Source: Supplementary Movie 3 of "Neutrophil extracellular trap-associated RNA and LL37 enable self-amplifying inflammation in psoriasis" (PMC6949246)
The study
The authors isolate primary neutrophils (PMNs) from human blood, expose them to different stimuli, including RNA complexed with the antimicrobial peptide LL37, and study how the cells respond, in connection with the skin disease psoriasis.

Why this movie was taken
Staining of fixed cells can create artefacts, so live cells were also filmed. This movie shows PMNs from one healthy donor (representative of six) given 600 nM PMA, a chemical neutrophil activator used as a control stimulus; companion movies show unstimulated and RNA-LL37-treated cells. Four panels side by side, labelled: DNA (Hoechst 33342, blue, nuclei), RNA (SYTO RNAselect, green), BF (bright field) and DIA (a second transmitted-light view, not explained in the paper). Widefield microscope, x40. Imaging began immediately after the stimulus was added, one picture every 3 min according to the methods; the legend says 3 h in total. No clock or scale bar is visible in the frames seen.

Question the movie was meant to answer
What happens over time to the DNA stain, the RNA stain and the appearance of living neutrophils after PMA is added?

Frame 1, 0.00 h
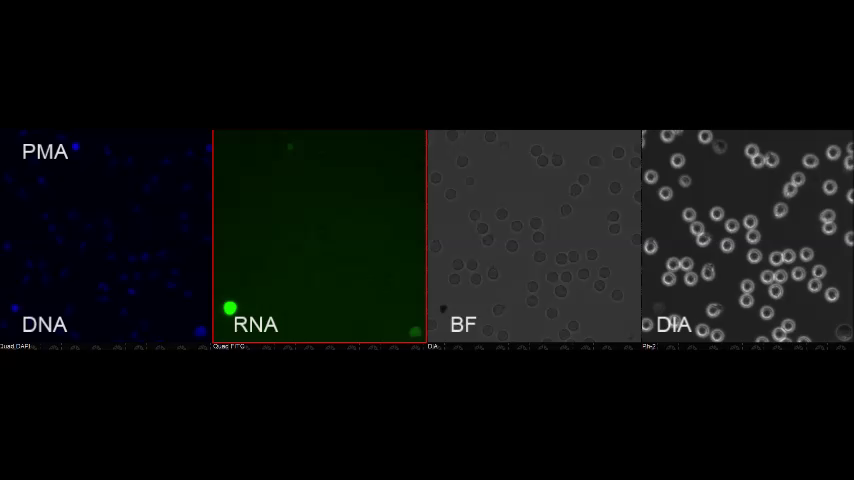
These are human blood neutrophils, short-lived cells that carry antimicrobial granules and a compact, lobed nucleus with condensed chromatin. They normally kill microbes by engulfing them, releasing granules and producing an oxidative burst. PMA bypasses surface receptors and activates protein kinase C. In other work, this drives NADPH oxidase, and over a few hours elastase and myeloperoxidase help loosen the chromatin until the nucleus swells, the membranes fail and DNA is expelled as a neutrophil extracellular trap (NET). The movie tests whether living cells follow that course, and whether RNA becomes stainable or released along with DNA.

PMA has only just been added, and most cells look intact and largely unspread. They are round, with a bright halo in the DIA view, which is phase contrast; a few already have a ragged edge. Their Hoechst signal is small and faint, consistent with compact nuclei still taking up dye, and almost none show RNA stain above background. Three objects differ. One is a rimless ghost whose nucleus is already about one and a half times the normal width, and one has a dim rim over a very bright, compact nucleus; both were probably dying before PMA could act. The most intense RNA signal comes from an object that is dark in bright field, so it could be a pyknotic cell, debris or clumped dye. No NETs are visible, so this is the baseline.

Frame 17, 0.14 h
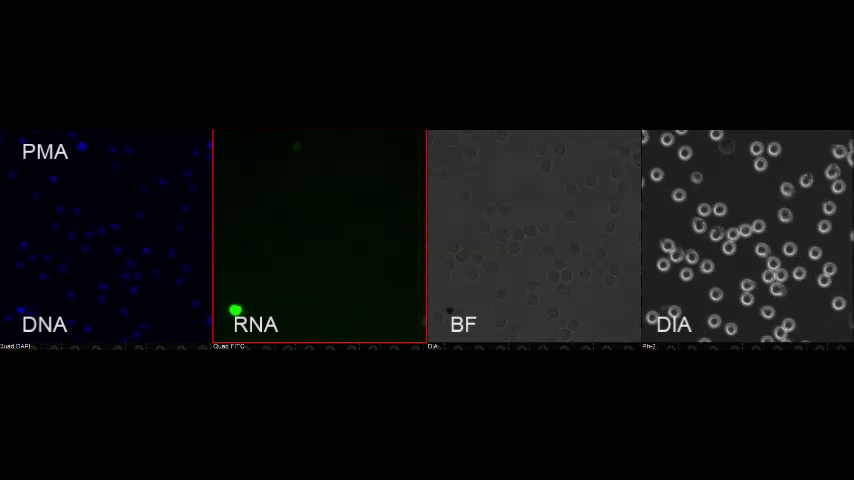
The neutrophils are beginning to change shape at their surface while their nuclei remain compact. Within about eight minutes, more cells have lost their even round outline: the rim opens on one side, where a ragged, granular protrusion pushes out. Cells with an open rim rise from about one in twenty to one in eight. The protrusions are probably actin-driven ruffles or early lamellipodia, and they are dynamic, since at least one cell that had a protrusion at the start is round again. Unstimulated neutrophils in the companion movie ruffle to a similar degree over the same minutes, so settling onto the glass is enough to explain it, and a PMA contribution cannot be read from shape alone. Neighbours also change spacing, so the cells are still loosely attached and may be crawling or drifting.

Hoechst marks more nuclei clearly, which fits continuing dye uptake; those of intact cells remain small. The dim-rimmed cell that was bright at the start has turned into a ghost, and its nucleus and SYTO signal have both widened by a quarter or more, so a cell already dying opens its chromatin within minutes. Elsewhere RNA staining has not appeared, and no DNA has been released.

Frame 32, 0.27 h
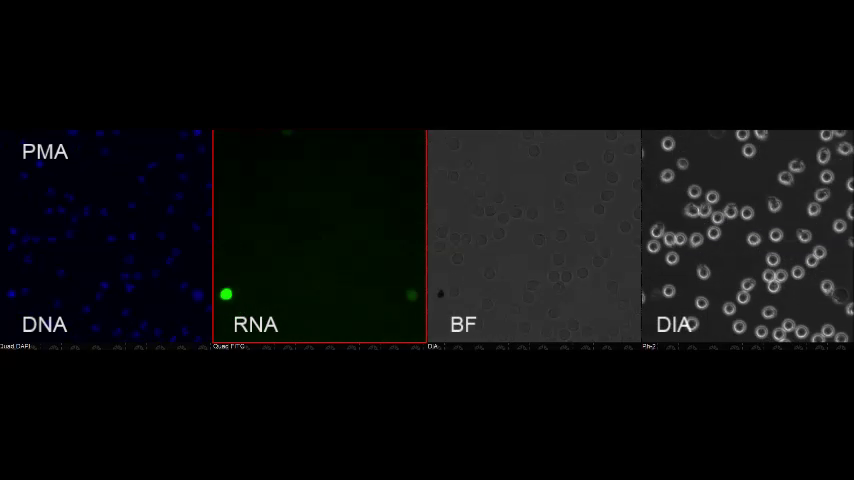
PMA-treated neutrophils are still in the early surface-remodelling phase. The ruffled state is spreading slightly but remains reversible: some previously round cells now have an open, ragged edge in DIA, while others keep or reduce their protrusions and most stay smooth. Cells seem to reach the threshold for protrusion at different times. Unstimulated neutrophils show the same proportion of open-edged cells at this time, so this probably reflects first contact with the glass more than protein kinase C.

Attachment is uneven. The tight cluster below the centre barely moves, while many cells toward one side shift about a cell diameter or so in a similar direction, roughly keeping their arrangement. The intensely RNA-stained object moves with them, so fluid flow explains this better than crawling; few cells seem firmly adherent.

Hoechst is slightly clearer, as it also becomes without PMA, and nuclei of intact cells remain compact. The second, dimmer SYTO-positive cell was already at the field's edge and probably drifted in, so it is not evidence of new RNA staining. It is a rimless ghost with a nucleus about one and a half times the usual width, held as a smooth round disc. No DNA release is visible.

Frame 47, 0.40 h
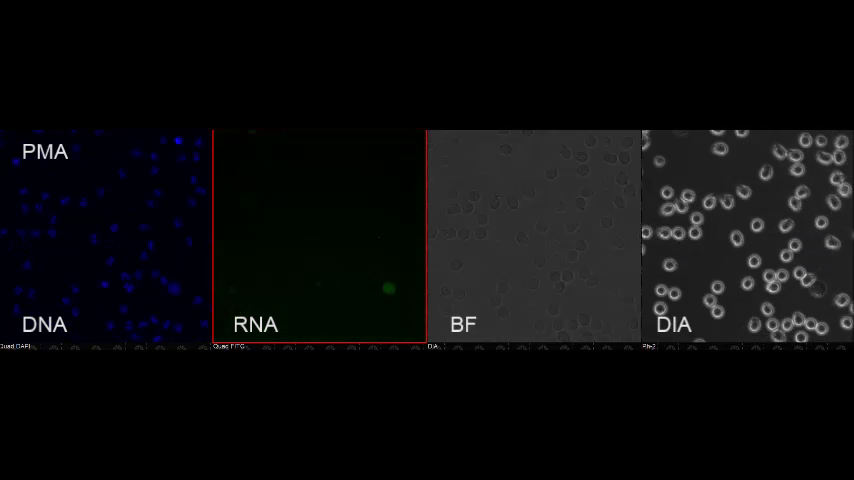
The neutrophils are moving from local ruffling toward a drawn-out, asymmetric shape. In DIA, more cells are now oval, with a thinned, open edge at one end and a smooth rim at the other; nearly one in five has an open rim, the highest share so far. This probably reflects actin-driven protrusion concentrating on one side. Unstimulated neutrophils reached a similar share slightly earlier and are already rounding again, so PMA may prolong this phase, but the difference is only a few cells. It looks like early polarity, although directed crawling is not evident. Switching continues in both directions: tracked by their neighbours, some smooth cells have opened an edge while at least one ruffled cell has become round again.

Adhesion is still patchy. The cluster below the centre is nearly fixed, while others shift together by more than a cell diameter. The intensely RNA-stained object was at the leading edge of that drift and has left the field, so its loss is not RNA degradation. The dimmer ghost has been carried inward.

Apart from that ghost, Hoechst-marked nuclei remain compact, and intact cells show no convincing RNA signal. Surface remodelling thus precedes chromatin swelling or DNA release in these cells.

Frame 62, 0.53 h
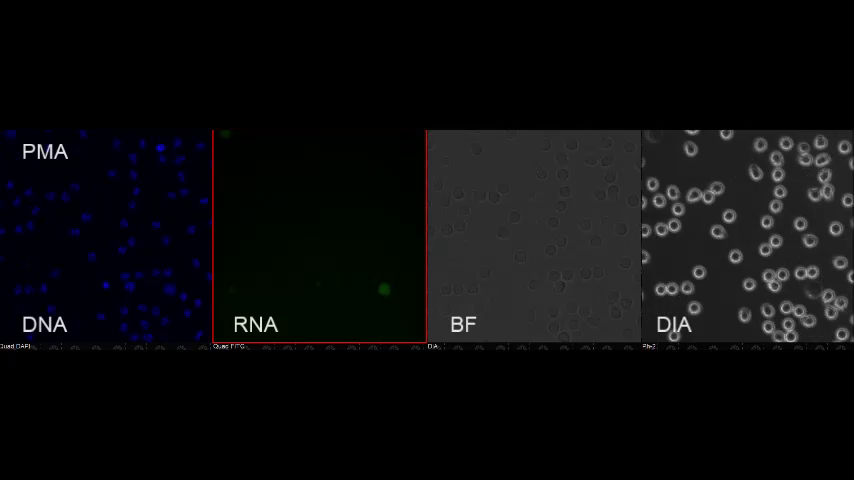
Many neutrophils have pulled their ruffles back in rather than polarising further. Followed by their neighbours, a bean-shaped ruffled cell, a touching ruffled pair and the ragged cell beside the dim SYTO-positive one have all become round, with nearly complete refractile rims. The share with an open rim has halved to about one in ten. A minority still protrude, and one oval cell now has a blurred bulge on a different side. The drawn-out shapes were therefore mostly transient, not the start of stable polarity. Cortical actomyosin tension probably outweighs protrusion in weakly attached cells. Unstimulated neutrophils also end this interval mostly round, so a PMA-specific rounding step is not shown.

The cluster below the centre stays fixed while many others are carried together by more than a cell diameter, so adhesion remains patchy.

Hoechst-marked nuclei of intact cells stay small, with no swelling or DNA release. The dim SYTO-positive cell, a rimless ghost in DIA, is little changed. A faint RNA signal at the field's edge fits the dying cell seen at the start, carried along the edge; it is now a wide ghost over a broadened, dimmer nucleus. Intact cells show no convincing RNA staining.

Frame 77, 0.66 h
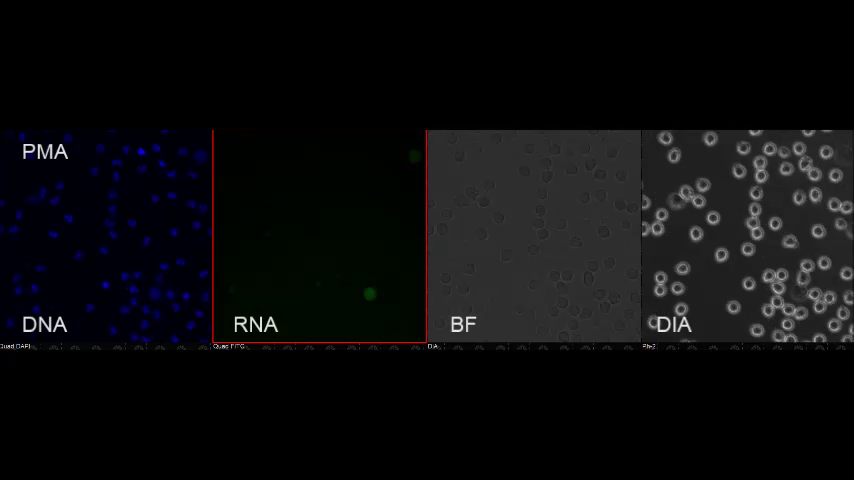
The neutrophils are still mostly in the rounded state, but one cell now differs sharply. It is wide, dim and rimless in DIA, pressed against a small group of refractile cells. No such ghost was there at 0.53 h and one refractile cell nearby is now unaccounted for, so a previously intact cell has probably changed within about eight minutes. Its exact origin is uncertain because neighbours moved. Its Hoechst-marked nucleus is drawn out and dimmer, nearly half as wide again as its neighbours', with no SYTO signal. This fits a cell spreading flat and stretching its nucleus with it, perhaps through PMA-activated integrins; in other work PMA-treated neutrophils first adhere and flatten (PMC6138659). Early loss of contents is not excluded.

Elsewhere retraction continues: the cell with the blurred bulge is round and an elongated one has shortened. Many neighbours still drift together, while the cluster below the centre stays put.

Nuclei of intact cells remain compact. The second SYTO-positive cell near the upper edge fits entry with the drift. Like the older ghost now slipping between cells of the lower cluster, it carries a broad, smooth Hoechst disc almost twice the usual width, so it arrived with its chromatin already loosened.

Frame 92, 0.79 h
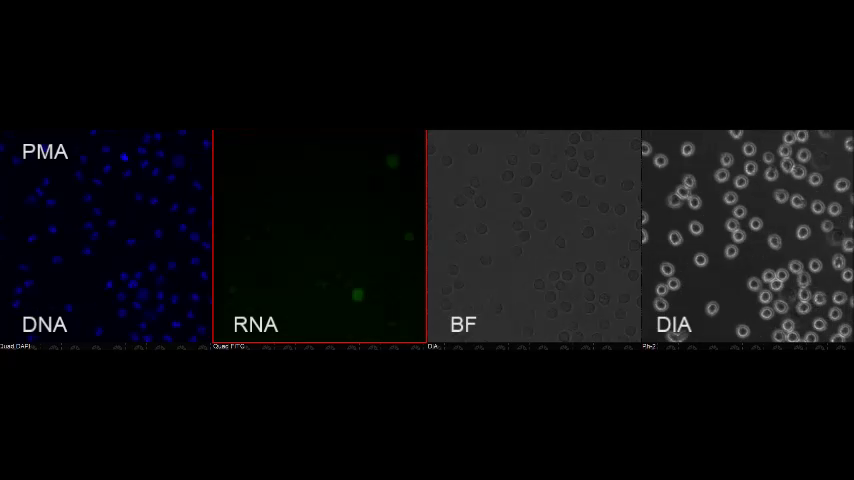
The dim, wide cell flagged at 0.66 h is recovering rather than dying. Still pressed against the same refractile neighbours, it has become narrower and regained a partial, brighter rim around a dark centre, and its nucleus has drawn in. It more probably spread flat for a short time and then retracted, although a cell briefly out of focus could look similar.

Its small group barely moves while most surrounding cells drift more than a cell diameter past it, and one drifting neighbour has been carried into contact. This suggests that the group is anchored, perhaps by PMA-activated integrins, and that anchored cells can catch loose ones. Elsewhere most neutrophils remain round, with a few ragged or slightly oval edges.

Nuclei of intact neutrophils stay compact, with no DNA release and no convincing RNA signal. A third SYTO-positive cell, near one side of the field, fits arrival with the drift. It is a granular, rimless ghost whose nucleus is about a third wider than normal, so its chromatin may be just starting to loosen. The two older SYTO-positive ghosts keep broad, smooth Hoechst discs, and a still fainter disc without clear SYTO signal lies among the lower cluster.

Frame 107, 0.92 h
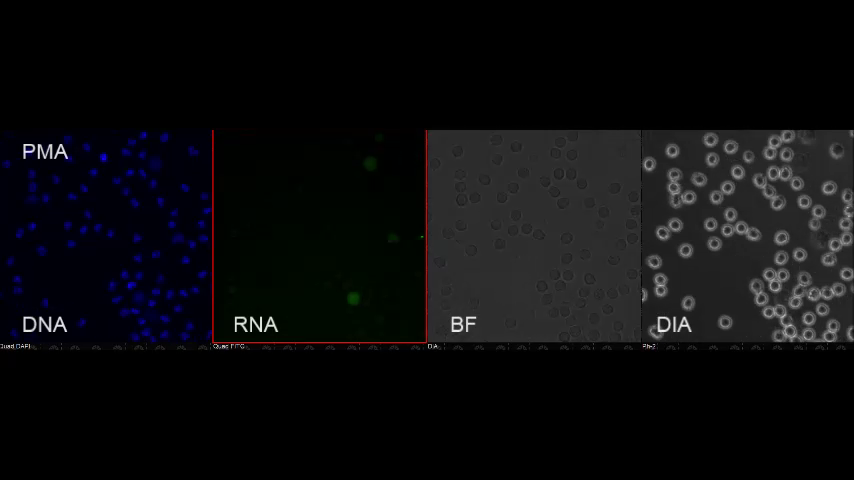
The neutrophils remain in the rounded, poorly spread state almost an hour after PMA; the main change is in which cells touch. The drift carries many of them more than a cell diameter in one direction but not equally. The field now holds about half as many cells again as at the start, and most lie on one side, so spaced cells form short touching chains. Activated β2 integrins are known to promote neutrophil-neutrophil adhesion, but collision between cells moving at different speeds could do the same. Unstimulated neutrophils also drift and gather, so crowding itself is not a PMA response.

At the surface, an oval, ragged cell apparently keeps its shape while joining a chain, and a neighbour with an open edge has partly closed its rim. Most others are smooth, so protrusion remains local and reversible.

Nuclei of intact cells stay compact, with no DNA release. The brightest SYTO-positive cell has barely moved and may be held among the lower cluster, while two others travel with the drift. Of these, the ghost that arrived at 0.79 h has a slightly broader nucleus again. A tiny RNA-stained spot at the field's edge is too small for a whole cell and could be a fragment; intact neutrophils remain without convincing RNA signal.

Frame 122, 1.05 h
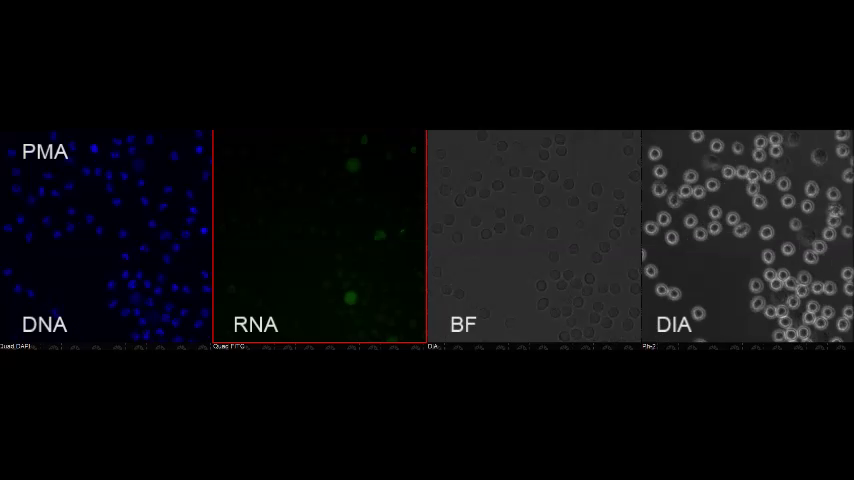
One neutrophil has lost its refractility in place. In the upper group a cell that was round and bright-rimmed at 0.92 h is now a wide, dark, rimless ghost that hardly moves, with at most a trace of SYTO signal. It may have flattened onto the glass, as the reversible cell at 0.66 h probably did, or swollen before lysis. A second cell with a fading rim around a dark centre drifts with its neighbours.

Contacts between neutrophils are being tested by the drift, and some hold. A chain of refractile cells near one side travels more than a cell diameter together and gains a member, and a ragged, bean-shaped cell keeps its partner, while another pair separates. This fits patchy adhesion, although shared flow could also keep neighbours together. A rimless, bubbly cell attached to the chain was already at the edge at 0.92 h, so its breakdown was not witnessed here.

A very faint SYTO signal now begins to show over the nuclei of intact, refractile neutrophils. The tiny RNA-stained spot moves with one such cell. Intact nuclei remain compact, but the ghost that arrived at 0.79 h keeps widening its Hoechst disc, now about one and a half times normal, with no loss of total signal: early chromatin loosening without release.

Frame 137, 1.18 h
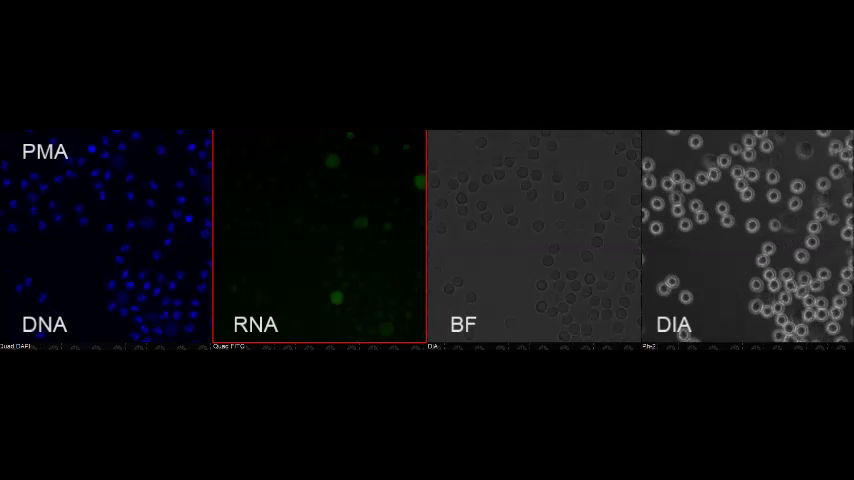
Most neutrophils remain round with compact Hoechst-marked nuclei, but adhesion is diverging between neighbours. The dim cell that flattened at 0.66 h is still in the same place, with a faded, open rim, while surrounding cells pass it by about a cell diameter and one has been carried into contact. Half an hour in one spot fits a neutrophil that has spread and gripped the glass, probably through activated integrins, better than imminent lysis. The rimless ghost formed at 1.05 h also stays put.

Neutrophil-neutrophil contacts are only partly stable: the chain has split, with some links kept and others lost. The bean-shaped cell has rounded up but kept its partner, so contact does not depend on the ruffled shape.

The brightest SYTO-positive cell has moved about a cell diameter although the lower cluster is fixed, so it was not firmly held there. An intense signal at the side fits entry with the drift, and a faint, cell-sized disc beneath the lower cluster came in across the field's lower edge. SYTO signal over intact nuclei is faint but rising, and in about a third of them it stands out clearly. The drifting ghost from 0.79 h has widened its nucleus further, to nearly twice normal, without releasing DNA.

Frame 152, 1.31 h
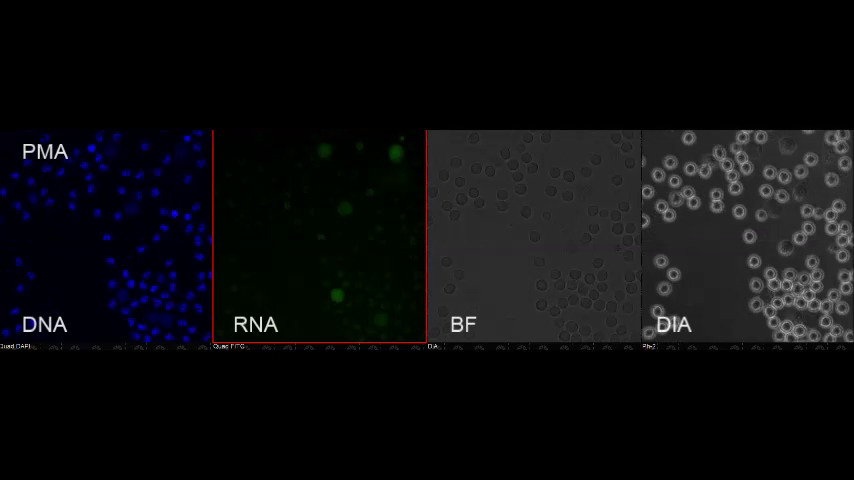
The PMA-treated neutrophils are more sharply divided between gripped and loose cells, and one loose cell has begun to fail. A drifting neutrophil that was bright-rimmed and RNA-negative at 1.18 h is now dim with a dark, granular centre and only part of its rim. Its nucleus is still compact and its SYTO signal barely above background, so loss of refractility comes first in this cell.

The dim cell flattened since 0.66 h has again stayed in place, with a more broken rim. Its former partner has been carried off, and a touching pair has drifted into it instead. This strengthens adhesion over a passing fluctuation. The rimless ghost in the upper group also stays put while a ragged neighbour slides along its edge; it shows no clear SYTO signal, so loss of refractility does not by itself reveal stainable RNA. Bonds between cells remain selective, with some pairs and chains holding while a triplet loosens.

The faint disc beneath the lower cluster persists with a broad, smooth Hoechst signal, as expected of a decondensed ghost that drifted in. SYTO over intact nuclei keeps creeping up and is now clear in about half of refractile cells. The ghost from 0.79 h carries a Hoechst disc about twice normal width, still confined, and no DNA is expelled.

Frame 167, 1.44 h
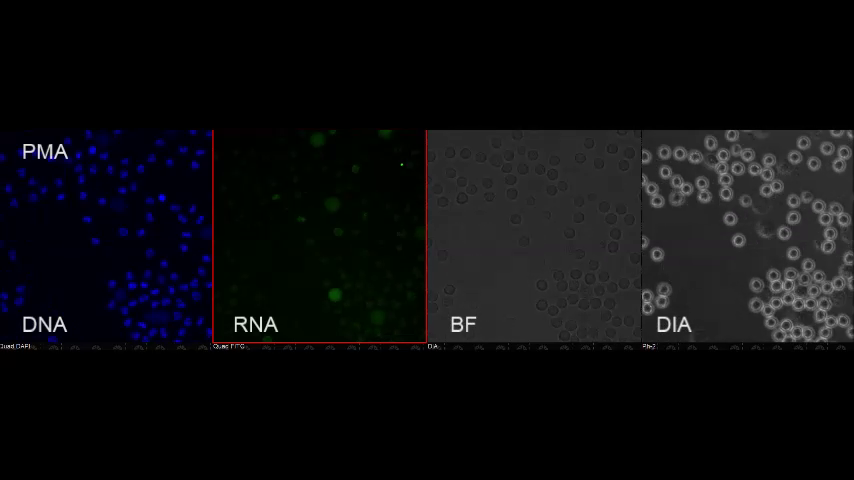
One neutrophil is now clearly failing. The drifting cell that dimmed at 1.31 h has lost nearly all its refractile rim, leaving a wider, granular arc in DIA, and has been carried more than a cell diameter with loose neighbours. A small SYTO signal has appeared over its nucleus, which is slightly broader than before. Loss of membrane integrity fits: cytoplasm escaping or being diluted lowers refractility, and dye reaches nucleic acid more easily, although flattening followed by detachment is not excluded.

The gripped cells behave differently. The dim cell flattened since 0.66 h stays in place with a partial rim and almost no SYTO signal, and the rimless ghost in the upper group also holds its position. Dimness alone therefore does not predict failure; a spread, adherent cell can look similar.

The ghost that arrived at 0.79 h now has a Hoechst disc more than twice the normal width, with its total Hoechst signal unchanged and its SYTO disc equally wide. Its chromatin has probably opened gradually over about forty minutes and remains inside the cell outline. Other broad discs arrived that way. Most neutrophils remain round with compact nuclei, faint SYTO over many of them, and no visible DNA release, so failure involves individual cells, not a synchronous response.

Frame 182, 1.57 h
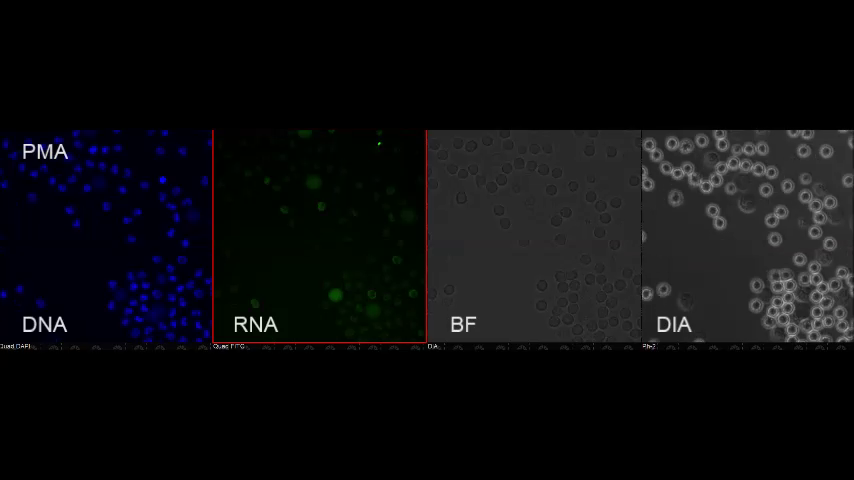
RNA staining is strengthening in individual neutrophils that are losing integrity, still without synchrony. The failing cell has been carried on with the drift as a rimless, granular ghost, and its SYTO signal has travelled with it and become a small ring. The ring is no wider than the Hoechst-marked nucleus, so the dye sits in or tightly around the nucleus rather than throughout the cytoplasm. It could mark perinuclear or nuclear RNA; weak binding of this dye to DNA cannot be fully excluded (PMC11239898). The nucleus looks slightly rounder and broader than most neighbours, possibly early chromatin loosening, though the difference is small.

More ring-like SYTO signals now appear, including over another rimless cell near the small group at the side and over cells in and beside the lower cluster. Some may have drifted in, but those in the nearly fixed cluster make new staining of resident cells convincing. Refractile neighbours also carry faint SYTO over compact nuclei, in most of them, so the dye does not mark only failed membranes.

The broad, faint Hoechst discs coincide with equally wide SYTO hazes and drift without spreading. At least the ghost followed from 0.79 h reached this state by widening, so these are probably decondensed nuclei held inside ghosts, not NETs.

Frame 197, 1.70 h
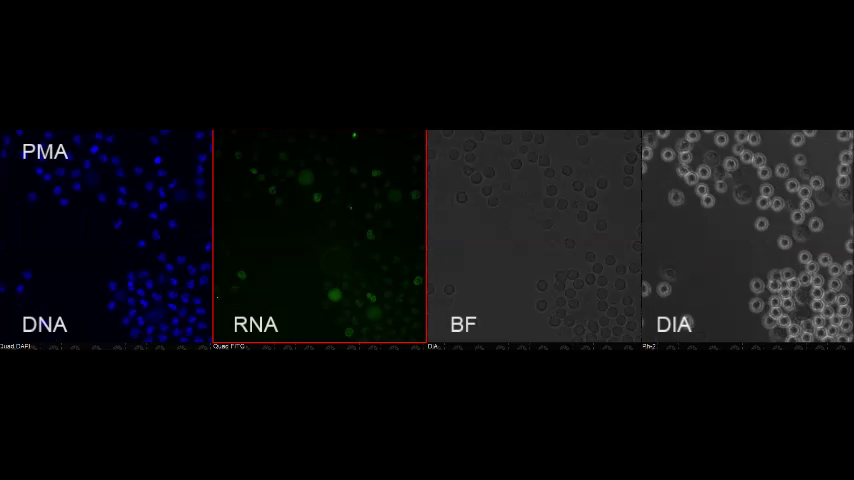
PMA-treated neutrophils are continuing to lose integrity one by one, and SYTO signal rises in the failing cells before any DNA is expelled. A ghost above the lower cluster has drifted by about two cell diameters; its SYTO signal has travelled with it and become brighter and patchier over a still compact nucleus. A much fainter cell amid the refractile neighbours has also brightened along the drift path, and another signal has strengthened at the lower edge of the nearly fixed cluster. These changes favour new staining over simple arrival, although signals at the side may have drifted in. The patches sit over the nucleus, so they may be perinuclear RNA, nuclear RNA or some binding to DNA. The rise is not limited to ghosts: about a quarter of refractile neutrophils now carry a moderate SYTO signal too.

The failing cell followed since 1.31 h moves only about half as far as its neighbours, so it may be gripping the glass while remaining a wide, granular ghost. Its SYTO signal has climbed again, but its nucleus has not expanded, so chromatin loosening has not started there. Most neutrophils remain refractile with compact nuclei, a few older ghosts keep their broad discs, and no NET is visible.

